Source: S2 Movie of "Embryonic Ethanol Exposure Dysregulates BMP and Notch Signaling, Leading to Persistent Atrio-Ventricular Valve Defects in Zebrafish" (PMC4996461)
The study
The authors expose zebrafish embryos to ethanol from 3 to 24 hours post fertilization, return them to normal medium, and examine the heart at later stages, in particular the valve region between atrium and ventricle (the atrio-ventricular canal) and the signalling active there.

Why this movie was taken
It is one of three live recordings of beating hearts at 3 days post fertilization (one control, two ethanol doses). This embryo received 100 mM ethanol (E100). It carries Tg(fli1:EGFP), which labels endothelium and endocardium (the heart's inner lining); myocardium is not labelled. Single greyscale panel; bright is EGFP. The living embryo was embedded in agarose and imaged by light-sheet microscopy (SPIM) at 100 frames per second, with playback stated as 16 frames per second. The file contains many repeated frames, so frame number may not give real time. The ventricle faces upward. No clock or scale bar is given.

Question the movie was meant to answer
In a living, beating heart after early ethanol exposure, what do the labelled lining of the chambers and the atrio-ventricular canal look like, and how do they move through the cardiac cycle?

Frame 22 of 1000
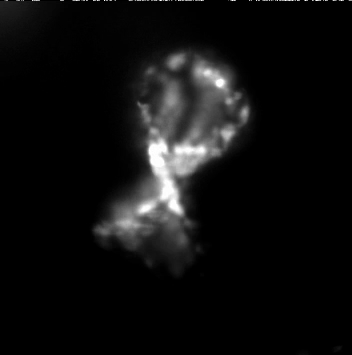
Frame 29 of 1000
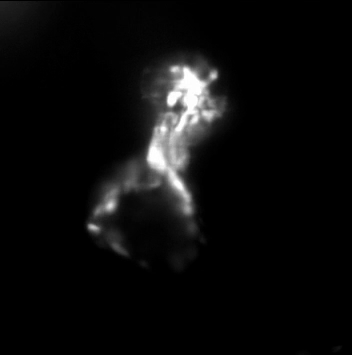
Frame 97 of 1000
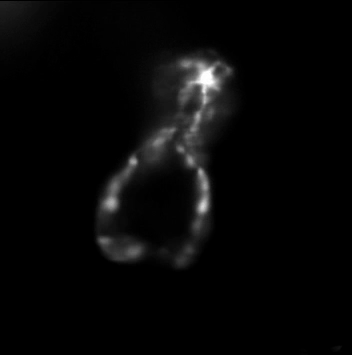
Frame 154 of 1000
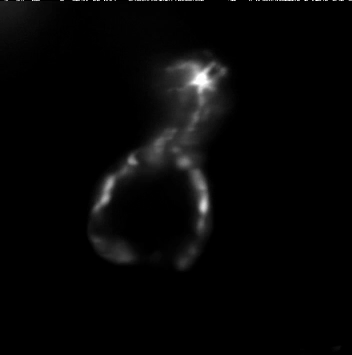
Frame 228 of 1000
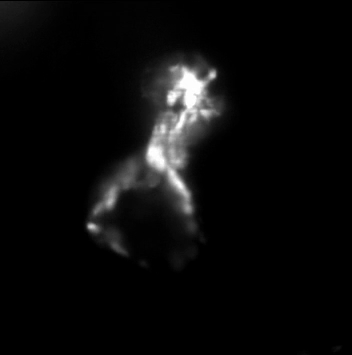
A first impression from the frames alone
When the canal closes, the pouch-side atrial wall appears to cross under the pouch and join the opposite bank, leaving the pouch as a cusp-like pocket. Seen: in the squeeze (frames 1, 29, 57, 113, 228, 283, 370, 396) the bright atrial strand on the pouch side runs to the compact cluster of the other bank. The pouch hangs beside it with a rounded lower edge and no clear join to that wall. When the canal is open (frames 15, 46, 102, 159, 215) the same atrial wall lies directly below the pouch-side bank. The notes treat closure as two bulky banks pressed together. Inference: the contact line may instead lie between the atrial-side edge of one bank and the opposite cluster, with the pouch as a recess on the ventricular side of it. That would be a rudimentary valve pocket with no thin free leaflet. Superposition of tissue at different depths could also produce the crossing.

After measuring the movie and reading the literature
Closing heart canal narrows to one line, reopens
In one living ethanol-exposed zebrafish heart, a bright band that seems to cross the closing canal in every beat is best explained by the canal's two walls meeting near the midline and separating again from the atrial end, and no hollow is visible in the neighbouring tissue that would make it a valve pocket.

Three things decide this case and cannot be tested here: whether the tissues touch, whether they lie at the same depth, and where blood goes. The movie is one optical plane of one embryo with only the heart's lining labelled.

What is seen is reliable. In this heart the ventricle and atrium are joined by a canal with a labelled bank of cells on each side. As the ventricle squeezes, a bright strand runs from the atrial wall on the pouch side up to the opposite bank, as the first reader wrote. In 35 of 35 full beats, two separate walls become one line, the left having moved about 28 pixels and the right about 26. As the atrium refills, the line splits in the same order, nearest the atrium first, in 35 of 35 beats. The top of the dark atrial space climbs beside it in 32 of 33 scorable beats, though that measure failed at a stricter threshold.

The best explanation is ordinary midline closure. The walls narrow to one slanting line and separate from the atrial end, while the line stays aligned with the right wall and so looks like a strand crossing under the pouch. Contact is inferred. One result goes against a clean version: the inner left branch fades as it leaves the strand and could not be followed into the outer left wall. Overlap at different depths is therefore a serious rival.

The first reader was partly right that the closing line lies partly on the atrial side of the banks. The pocket is not supported. The right wall is linked more strongly to the opposite cluster than to the pouch in 8 of 15 phase bins, but equally in the other 7. The pouch shows no dark interior, its centre brightens from about 75 to 187, and only a shallow dip separates it from the strand. The gap beneath it is already present when the canal is open. A thin recess could still be hidden by blur.

Neither of the two other movies shows the same picture, but their orientation and shape differ. Nothing is claimed about ethanol.

The source paper uses this movie for long leaflets filling the ventricle; Fig 1 omits the squeeze phase with the strand. The nearest paper, PMC8794269, shows beating valves at this age and takes a gap between leaflet and wall as the sign of a free leaflet. Closure by cushions before leaflets is established. What is left as new is a modest description of how one malformed canal closes.

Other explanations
(1) Superposition or out-of-plane motion, about 25%. For: single plane, twisting heart, fading inner left branch, en-face streaked pouch, strong brightness changes. Against: one smooth line with SD 0.3-0.9 px at y=178 over beats (phases 24-32) and equal travel of both walls; but reproducibility does not exclude a reproducible depth overlap, and it may coexist with closure. (2) First reader's cusp pocket, about 8%. For: right wall linked more strongly to the opposite cluster than to the pouch in 8 of 15 phase bins, never less. Against: equal in 7 of 15 bins, no dark interior, only a shallow strand-pouch valley, pouch area shrinks, left wall moves as far as the right, and the gap beneath the pouch already exists when open. Blur could hide a thin recess. (3) Display or splice artefact, about 2%: all frames unique, 35 of 35 beats alike.

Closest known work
Nearest: PMC8794269 (opened), beating fli1a-labelled endocardium with the superior valve open and closed at 72 hpf; a gap (sinus) between leaflet and canal wall is its criterion for a delaminated leaflet. Same: age, label, beating canal, ventricular-side recess as the expected form of a valve. Differs: no ethanol, higher resolution; no such gap is resolved here. PMC13025464 (opened): review stating that cushions prevent backflow before leaflets are free; same principle of closure without a leaflet. PMC4894956 (opened): atrial-derived cells line the canal lumen while ventricular cells enter the jelly, so atrial-side tissue at the closing line is unsurprising. PMC2773122 and PMC3751826 (opened in passages): reversing flow through the canal, and tracked endocardial wall motion with peristalsis. PMC4996461 is the source. Left as new: only a description, in one E100 embryo, of an atrial-side closing line that splits in order from the atrial end beside a bulky bank.

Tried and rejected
Splicing or repeated frames: rejected. A check printed nothing; redone as a check. Layer counting from brightness: abandoned, saturated strand. Pouch lower edge at x=184: unusable from about phase 32 and at phases 18-20, when the wall or strand enters that column. Pouch area: weak as a filling test, since strand brightness and whole-ventricle shrinkage contaminate it. Lumen-top measure at a 0.4 threshold gave no scorable beats, so it depends on threshold. Connectivity came out equal in 7 of 15 bins and cannot prove that the pouch is detached. Tracing the inner left branch into the outer left wall failed because it fades. Control and E150 were compared by eye only. A title search for the 2008 high-speed valve imaging paper did not return it, so it was not read.

